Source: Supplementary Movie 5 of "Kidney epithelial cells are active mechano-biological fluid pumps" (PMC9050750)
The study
The authors grow kidney epithelial monolayers in a microfluidic device that measures fluid flow across the cell layer together with the hydraulic pressure on its apical and basal sides. They compare MDCK-II cells, primary human kidney cells and polycystic kidney disease cells. As a separate system they use MDCK-II monolayers on impermeable glass, where the cells form domes: fluid-filled cavities under the cell layer.

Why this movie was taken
It is part of the description of domes on glass, outside the device. It shows MDCK-II cells by label-free differential interference contrast (DIC), so grey levels do not report any particular molecule. Single panel, one field of view. The supplement gives a time step of 30 min and playback at 5 frames per second; the file has 17 frames and no printed clock. Scale bar 50 µm. No drug or pressure treatment is stated.

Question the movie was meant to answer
How do the size and shape of an MDCK-II dome on glass behave over several hours?

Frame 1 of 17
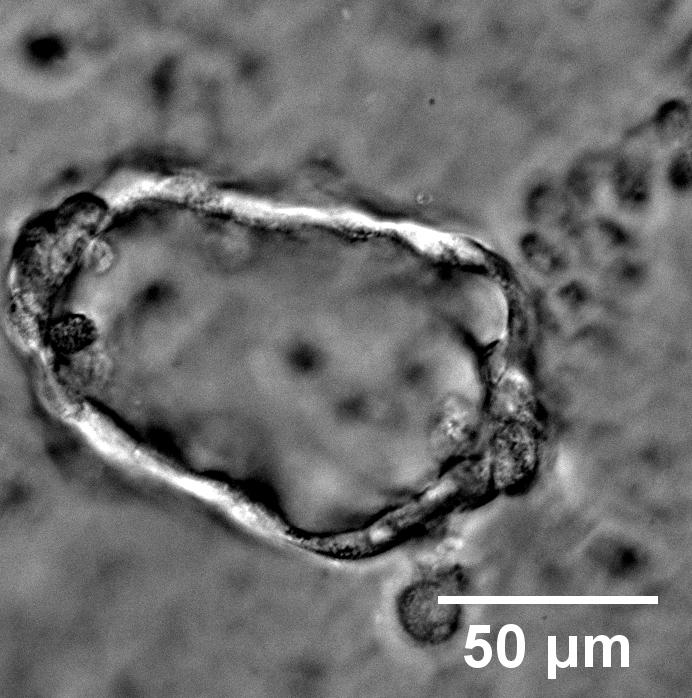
MDCK-II cells form a polarised sheet sealed by tight junctions, with their apical side facing the medium and their basal side facing the glass. In MDCK cells generally, basolateral Na⁺/K⁺-ATPase drives net salt transport from the apical to the basal side, and water follows by osmosis. Glass gives that fluid no exit, so it collects beneath the sheet, raises basal pressure and lifts poorly anchored cells into a dome; pressures of about 100–300 Pa have been measured across epithelial barriers, including MDCK domes (PMC6934680). The dome's size should reflect a balance between pumping, leakage through junctions, tension in the stretched cells and adhesion at the rim. Time-lapse tests whether that balance holds steady or shifts over hours.

Here the dome is already formed and fluid-filled: a closed cell wall, roughly 125 by 80 µm on its outside, surrounds a cavity of roughly 100 by 70 µm, while the surrounding monolayer is blurred, suggesting that the focal plane cuts through the raised wall. Along the two long sides the cells are drawn thin, as expected of a wall under tension, whereas thicker, rounded cells cluster at both ends. The outline is elongated and slightly angular rather than circular, so tension or rim attachment is probably uneven, or the dome is not fully inflated. One frame cannot tell whether it is filling, draining or steady.

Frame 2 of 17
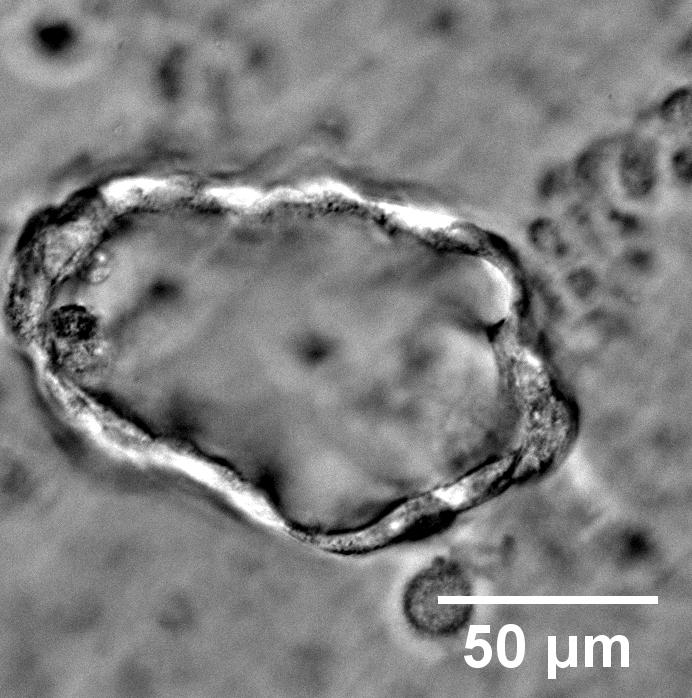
The dome enlarges slightly over this half hour, which suggests that fluid entering the cavity outpaces leakage for now. Allowing for a small drift of the field, its long axis grows from about 123 to 130 µm. Most of that gain is at the end with the rounded cells, where the wall moves outward by several micrometres, while the upper long wall bows out more modestly.

The rounded cells at the advancing end now form a smoother, continuous part of the wall, as if they were being drawn into it as it stretches. This end is probably yielding more easily, through weaker adhesion or lower tension, whereas the sharp inward notch beside it persists and may mark a cell junction or fold that resists spreading. The closed wall shows no visible breach. However, a domed wall looks wider when cut at a lower focal plane, so one interval cannot establish sustained filling.

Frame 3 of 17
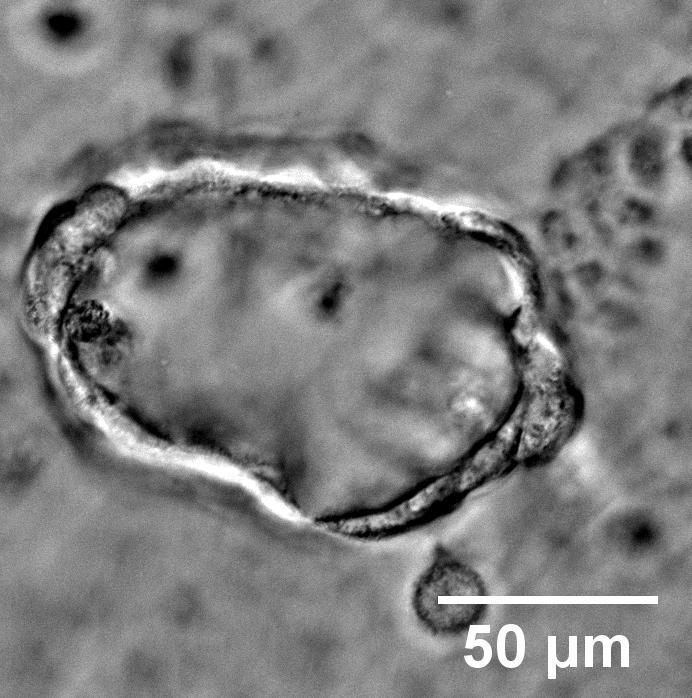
The dome changes shape more than size over this half hour: its wall becomes rounder while the cavity stays sealed. After allowing for drift, the long axis shortens slightly, from about 130 to 127 µm, while the left half of the lower long wall bows outward by a few micrometres and the upper wall by less. The enlargement in the previous interval therefore does not continue at the same end, and inflow and leakage may now be close to balanced. Fluid pressure acts equally on the whole wall, so these local movements probably reflect cells yielding or contracting to different degrees.

The inward notch shifts outward by about 2 µm and the wall beside it smooths, so it is less fixed than I suggested. The neighbouring thick cells still bulge outward, so they are not clearly being stretched into the wall. A dent persists in the lower wall, perhaps a stiffer or better anchored spot. A slight focus change could account for some of the small size differences.

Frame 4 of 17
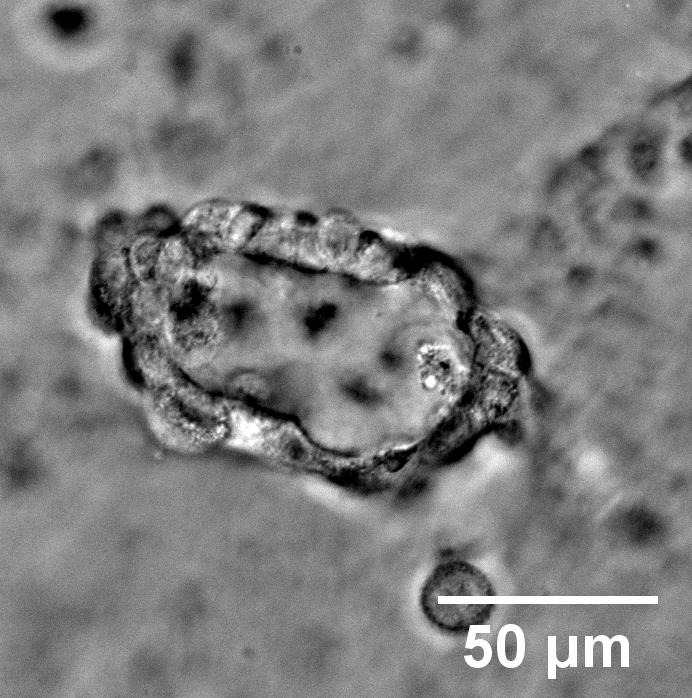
The dome partly collapses within this half hour: fluid leaves the cavity faster than the cells pump it in, so the near-balance I inferred in the last note did not last. The outer long axis falls from about 127 to 101 µm, and the cavity loses over half its cross-sectional area. Nearby out-of-plane cells look similar in both frames, so a focus shift is unlikely to explain this.

As the perimeter shortens, the thin side-wall cells become plump, reaching about 15 µm thick along the upper side, with bulging outer surfaces and clearer boundaries. This fits stretched cells recoiling as pressure falls, probably helped by actomyosin contraction, which could itself squeeze fluid out. A brief opening of a tight junction or rim attachment could release fluid this fast, but no gap is visible and any breach may already have resealed. The cavity remains enclosed, and the lower-wall dent persists as a step in the inner surface.

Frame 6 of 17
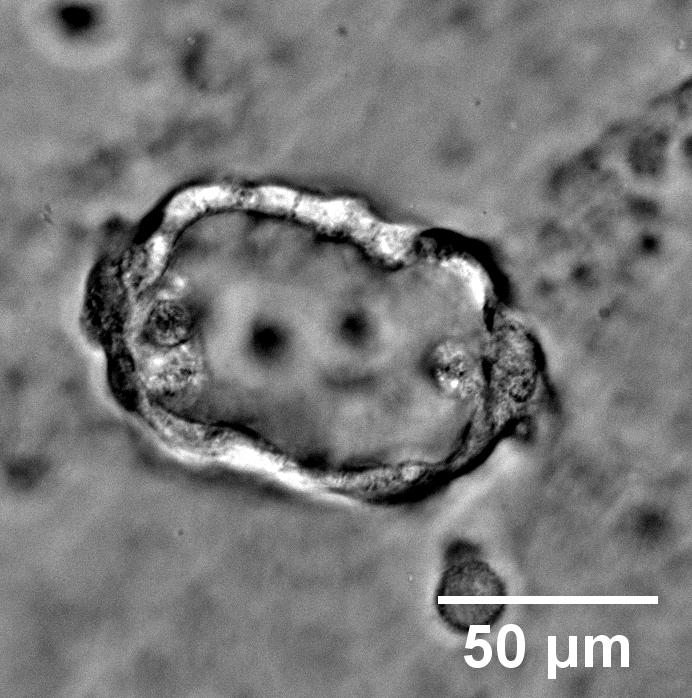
The dome is refilling: the cells again pump fluid into the cavity faster than it escapes, so the wall must have stayed sealed or resealed after the collapse. Over this hour the cavity widens from roughly 38 to 54 µm and its area increases by more than half, with the larger step in the first half hour. The outer long axis recovers only modestly, from about 101 to 106 µm, so the dome is still well short of its earlier size.

As fluid returns, the plump upper-wall cells flatten from about 15 to 8–9 µm thick and their outer bulges smooth out, which supports reversible stretching under pressure rather than lasting damage. The lower-wall step largely smooths out, so it was not a fixed anchor. An inward kink instead sharpens in the upper wall, probably where stiffer or more contractile cells resist stretching. Granular rounded bodies remain against both ends of the cavity; they may be unhealthy or shed cells, but DIC cannot tell.

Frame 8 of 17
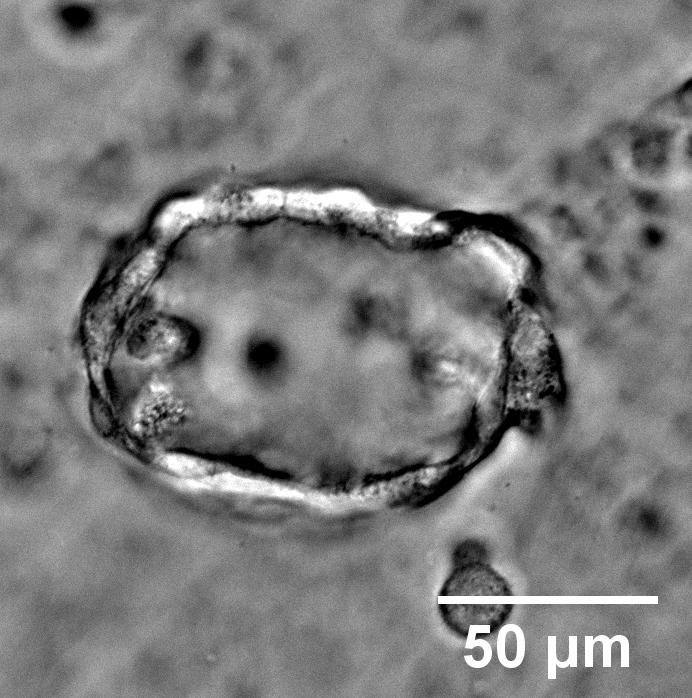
The dome keeps refilling, so net inflow still exceeds leakage. The cavity lengthens from about 80 to 92 µm and widens by about 5 µm, adding roughly a quarter to its area in two similar half-hour steps. The outer long axis changes by only a few micrometres, so most of the cavity's lengthening comes from the ends of the wall becoming thinner, while its widening comes from the long walls moving outward.

The stretching now reaches the thick end opposite the larger rounded cells: its clump flattens steadily, from about 11 to 9 and then 7 µm, and joins a smooth, continuous wall. These cells may begin to yield only after the side walls have been drawn out, though creep or neighbour rearrangement would look similar. The upper-wall kink broadens and softens, so it too was not a lasting stiff point. The granular body at the other end blurs, probably leaving the focal plane; its fate is unclear. The dome remains smaller than before the collapse.

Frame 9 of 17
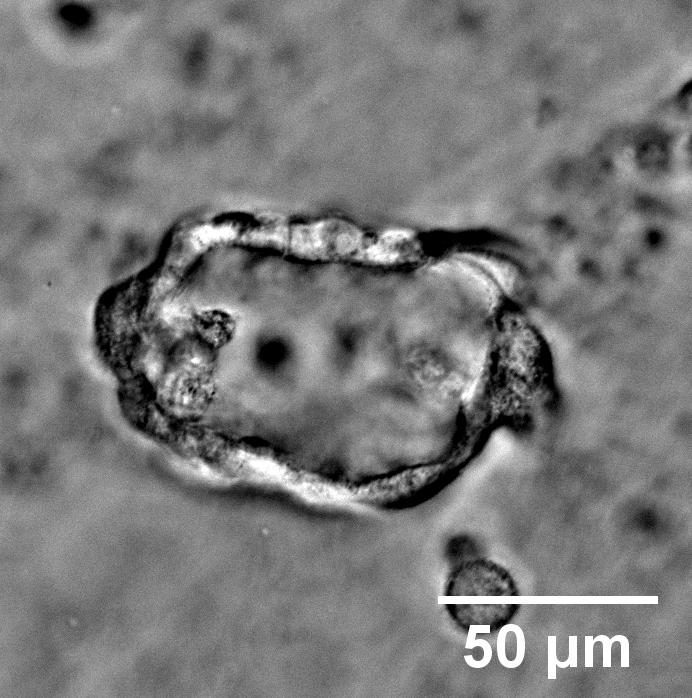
The dome loses fluid again before recovering its earlier size, so leakage or squeezing now outpaces pumping. The cavity shrinks from about 92 by 60 to 79 by 50 µm, losing roughly a quarter of its area, a milder drop than the first collapse. The upper wall retracts by about 6 µm while the lower wall moves less. Out-of-plane cells keep similar focus, which argues against a focal shift.

Cells around one recognisable upper-wall junction bulge outward again, and the recently flattened end thickens from about 7 to 10 µm and buckles outward. That end was therefore stretched reversibly, which weakens the creep or rearrangement alternative in my last note. Beside the upper kink the wall now shows two layers: a thin inner wall and a small, smooth, clear bulge outside it, which was not visible half an hour ago. It could be fluid pushed between or under wall cells, a cell bleb, or a fold of the slackened wall. Because this release starts from a smaller dome, one fixed bursting size is unlikely; a weakened junction, incomplete reseal or renewed contraction could explain it. No breach is visible. The granular bodies at the buckled end now lie farther inside the cavity outline, but their origin remains unclear.

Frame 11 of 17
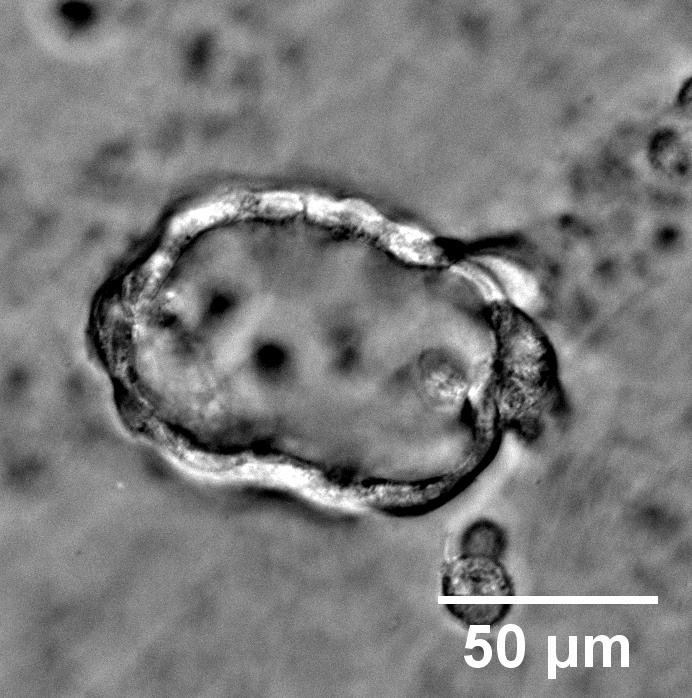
The dome refills for a second time, so pumping again outpaces leakage and whatever released the fluid did not last. Over this hour the cavity grows from about 79 by 50 to 84 by 56 µm, regaining much, but not all, of its latest loss. Both half hours contribute, whereas the loss was seen across a single one. Repeated abrupt release and slower recovery fits a brief leak that reseals while pumping continues, though a pulse of contraction followed by relaxation could look similar.

The recognisable upper-wall junction moves outward about 3–4 µm in each half hour, and its neighbouring cells thin from about 10 to 8 µm. The thick end opposite the larger rounded cells also flattens again, while the lower wall and the larger rounded cells change little. The upper wall is therefore probably the more compliant side in both directions. The clear bulge outside the thin wall beside the upper kink more than doubles in section, from about 40 to 90 µm². It contains no visible granules, so it is probably filled with fluid or clear cytoplasm, and it swells as the dome does, as if sharing its pressure. The granular bodies near the flattening end blur, perhaps because they move with the inflating wall.

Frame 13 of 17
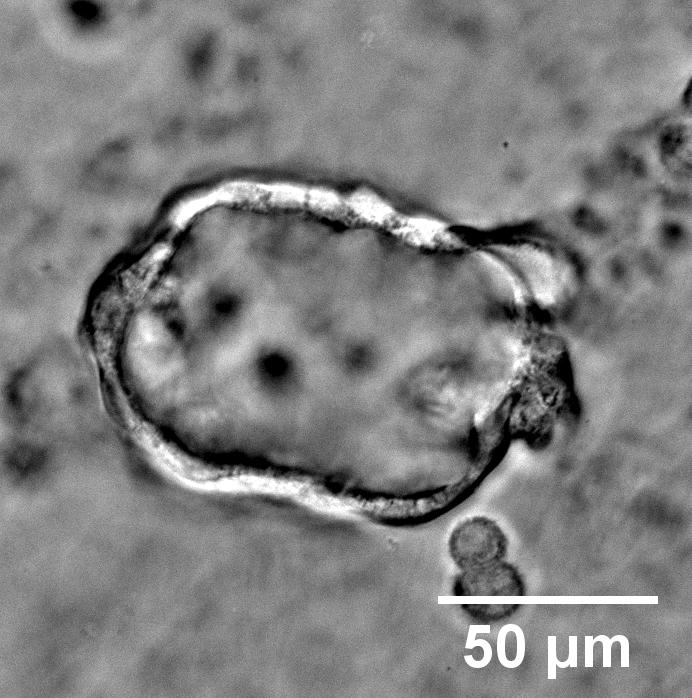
The dome keeps filling, so net inflow still exceeds leakage two hours into this second recovery. The cavity lengthens from about 82 to 91 µm and its midpoint widens from about 52 to 60 µm, gaining a little each half hour. That brings it back to its size before the second release, with no abrupt loss so far. Repeated slow recovery suggests the pumping cells remain functional, though the dome is still smaller than at the start.

The wall yields more evenly this time. After allowing for drift, the upper and lower walls each move outward by about 2–3 µm and the lower dent nearly straightens, so I was wrong to call the upper side the more compliant one in general. At the end with the larger rounded cells, the thin wall beside the upper kink is drawn longer while the thick clump stays bunched outside. The clear bulge outside that thin wall grows again, from about 90 to 130 µm² in section. Stretch and fluid therefore probably concentrate at this corner, which may be the weakest part of the wall. The granular body at that end blurs further, perhaps carried out of focus by the rising wall.

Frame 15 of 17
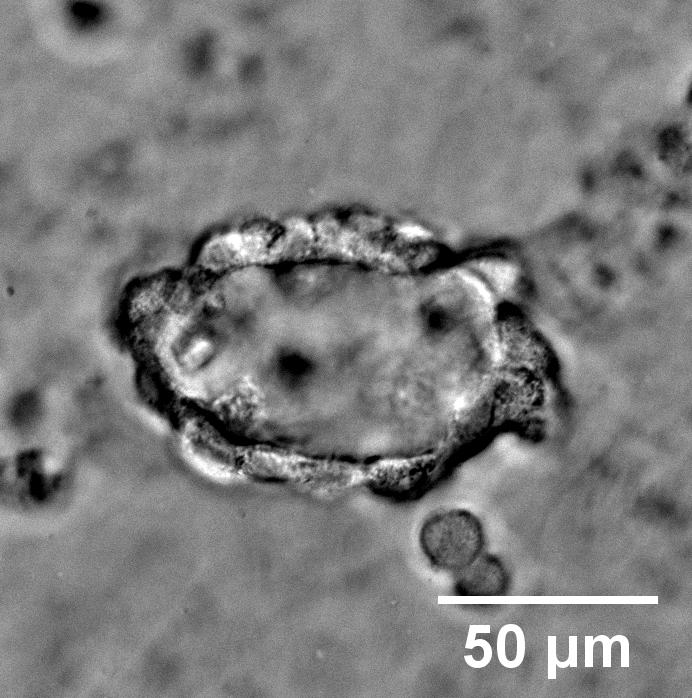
The dome abruptly loses fluid a third time, again ending a slow recovery: leakage or squeezing overtakes pumping. In the first half hour the cavity still grows by about a tenth, and at the weak corner its outline swells into the region of the clear bulge: the upper kink straightens and the thin wall between cavity and bulge fades to a faint line. In the second half hour the cavity shrinks to about 76 by 44 µm, losing over 40% of its area, and the thin inner wall reappears with a much smaller bulge outside it. Most out-of-plane spots keep similar focus, so the shrinkage is probably real. The bulge empties along with the cavity, which suggests that the two share pressure or fluid; whether fluid escaped there cannot be seen.

This time both long walls and the thick end opposite the larger rounded cells draw inward. Upper-wall cells thicken to about 11 µm, and cells along both sides bulge separately with clear boundaries, showing that recoil is shared around the wall. The three losses lie 2.5–3 h apart, fitting relaxation cycles: slow filling raises tension until junctions or the rim leak briefly, then reseal. They begin from different sizes, about 5,800, 4,200 and 4,800 µm² in section, so no single bursting size applies, though the threshold may vary with how well the wall resealed. A contractile pulse remains possible, and no breach is visible.

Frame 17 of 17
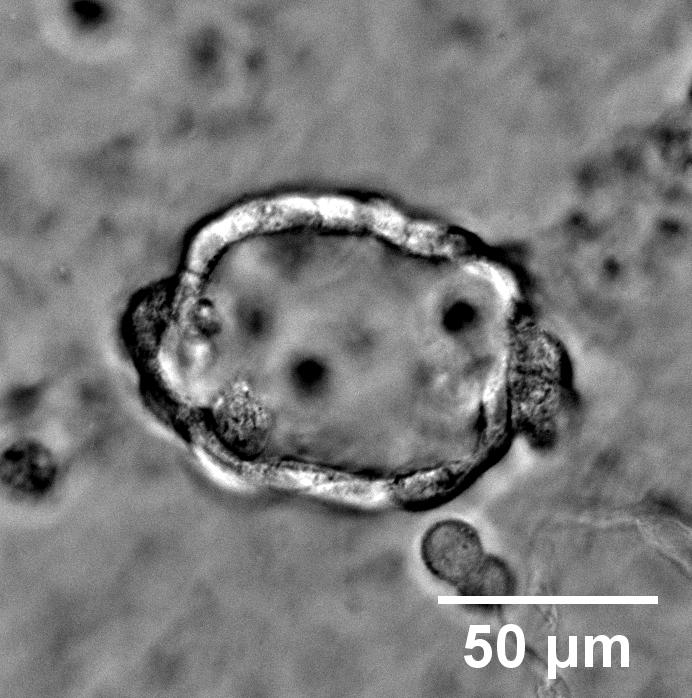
The dome starts a third refill within half an hour of the last loss, so the cells are still pumping and whatever leak opened was brief. Both half hours contribute: the cavity widens from about 44 to 50 and then 54 µm, while its length changes little, and its area grows by roughly a quarter. It remains well below its starting size.

Upper-wall cells flatten from about 11 to 8–9 µm, their separate bulges merging into a smooth band. At the end with the larger rounded cells, the clear bulge disappears and a thin continuous wall now lines the cavity while the clump stays bunched outside it, so the thin cells probably carry most of the tension. The bulge was therefore temporary and does not simply follow dome size, since it vanishes while the cavity refills. A granular body at the opposite end sharpens during this refill, so my idea that inflation carries such bodies out of focus does not hold generally.

Overall, this dome fluctuates through slow filling and rapid partial loss. Tension-gated leakage with resealing would explain these cycles, but without pressure or junction markers, contractile pulves cannot be excluded.

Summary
MDCK-II cells pump salt from their apical to their basal side, as known from other work, and water follows. Glass gives the fluid no exit, so it inflates the dome until leakage, wall tension and rim adhesion balance pumping. Here that balance never settles. The dome enlarges slightly and rounds up over the first hour, then loses about 60% of its cavity area between 1 and 1.5 h. It refills until about 3.5 h, loses roughly a quarter by 4 h, refills until 6.5 h, loses over 40% by 7 h, and is refilling again at 8 h.

With each loss, wall cells become plump and bulge separately; with each refill, they flatten into a smooth band. The cells therefore stretch reversibly, and the pumps probably keep working throughout. Rising tension that briefly opens junctions or the rim, followed by resealing, would explain this. Contractile pulses could look similar, since neither pressure nor leakage was measured; in other work, what makes MDCK domes collapse was still unknown (PMC6934680), and disturbing actomyosin often made domes fluctuate strongly (PMC10690596).

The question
The dome fluctuates rather than holding a steady size. Slow filling lasting about 2–2.5 h alternates with partial loss inside one 30-min interval (frames 3–4, 8–9 and 14–15). Its shape changes too: the outline shifts between elongated and rounder, and different wall segments yield in different cycles. The cavity never empties completely, and later peaks stay below the starting size. A mature dome filmed in the same way for the same paper (Supplementary Movie 6) stays within about 10% of its area for 15 h without an abrupt loss, so such fluctuation is not a property of every dome on glass.

The movie answers clearly for the size and shape of this dome in one optical plane. It answers only partly for domes in general, because one dome and three losses cannot establish a regular period. Volume and cause remain unmeasured.

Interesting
1. The losses start from different sizes: about 5,800, 4,200 and 4,800 µm² of cavity section (frames 3, 8 and 14). Peak size drops after the first loss and then partly recovers, so no single bursting size applies. Resealing may vary in strength, or the attached footprint may have shrunk. I am confident of the sizes, unsure of the cause. Confocal stacks with ZO-1 and adhesion markers, plus a fluorescent tracer in the medium, could separate these.

2. One corner behaves differently. Beside the larger rounded cells, a smooth clear bulge appears outside the thin wall with the second loss, grows to about 130 µm² during refilling, lies where the cavity outline swells at frame 14, shrinks with the third loss and is gone by frame 16. It may be a fluid pocket between or under wall cells at a weak, possibly leaky spot, or a cell bleb. I am sure of the bulge, unsure what it is. Membrane labelling, a tracer in the cavity and laser cuts would test this.

3. Granular bodies persist at the cavity's ends and change position and focus (frames 4, 8 and 17). They could be dying cells shed basally into the fluid, which might also open leaks. I have low confidence; they may lie above or below the cavity. Caspase and viability dyes with three-dimensional imaging would locate them and test whether shedding precedes each loss.

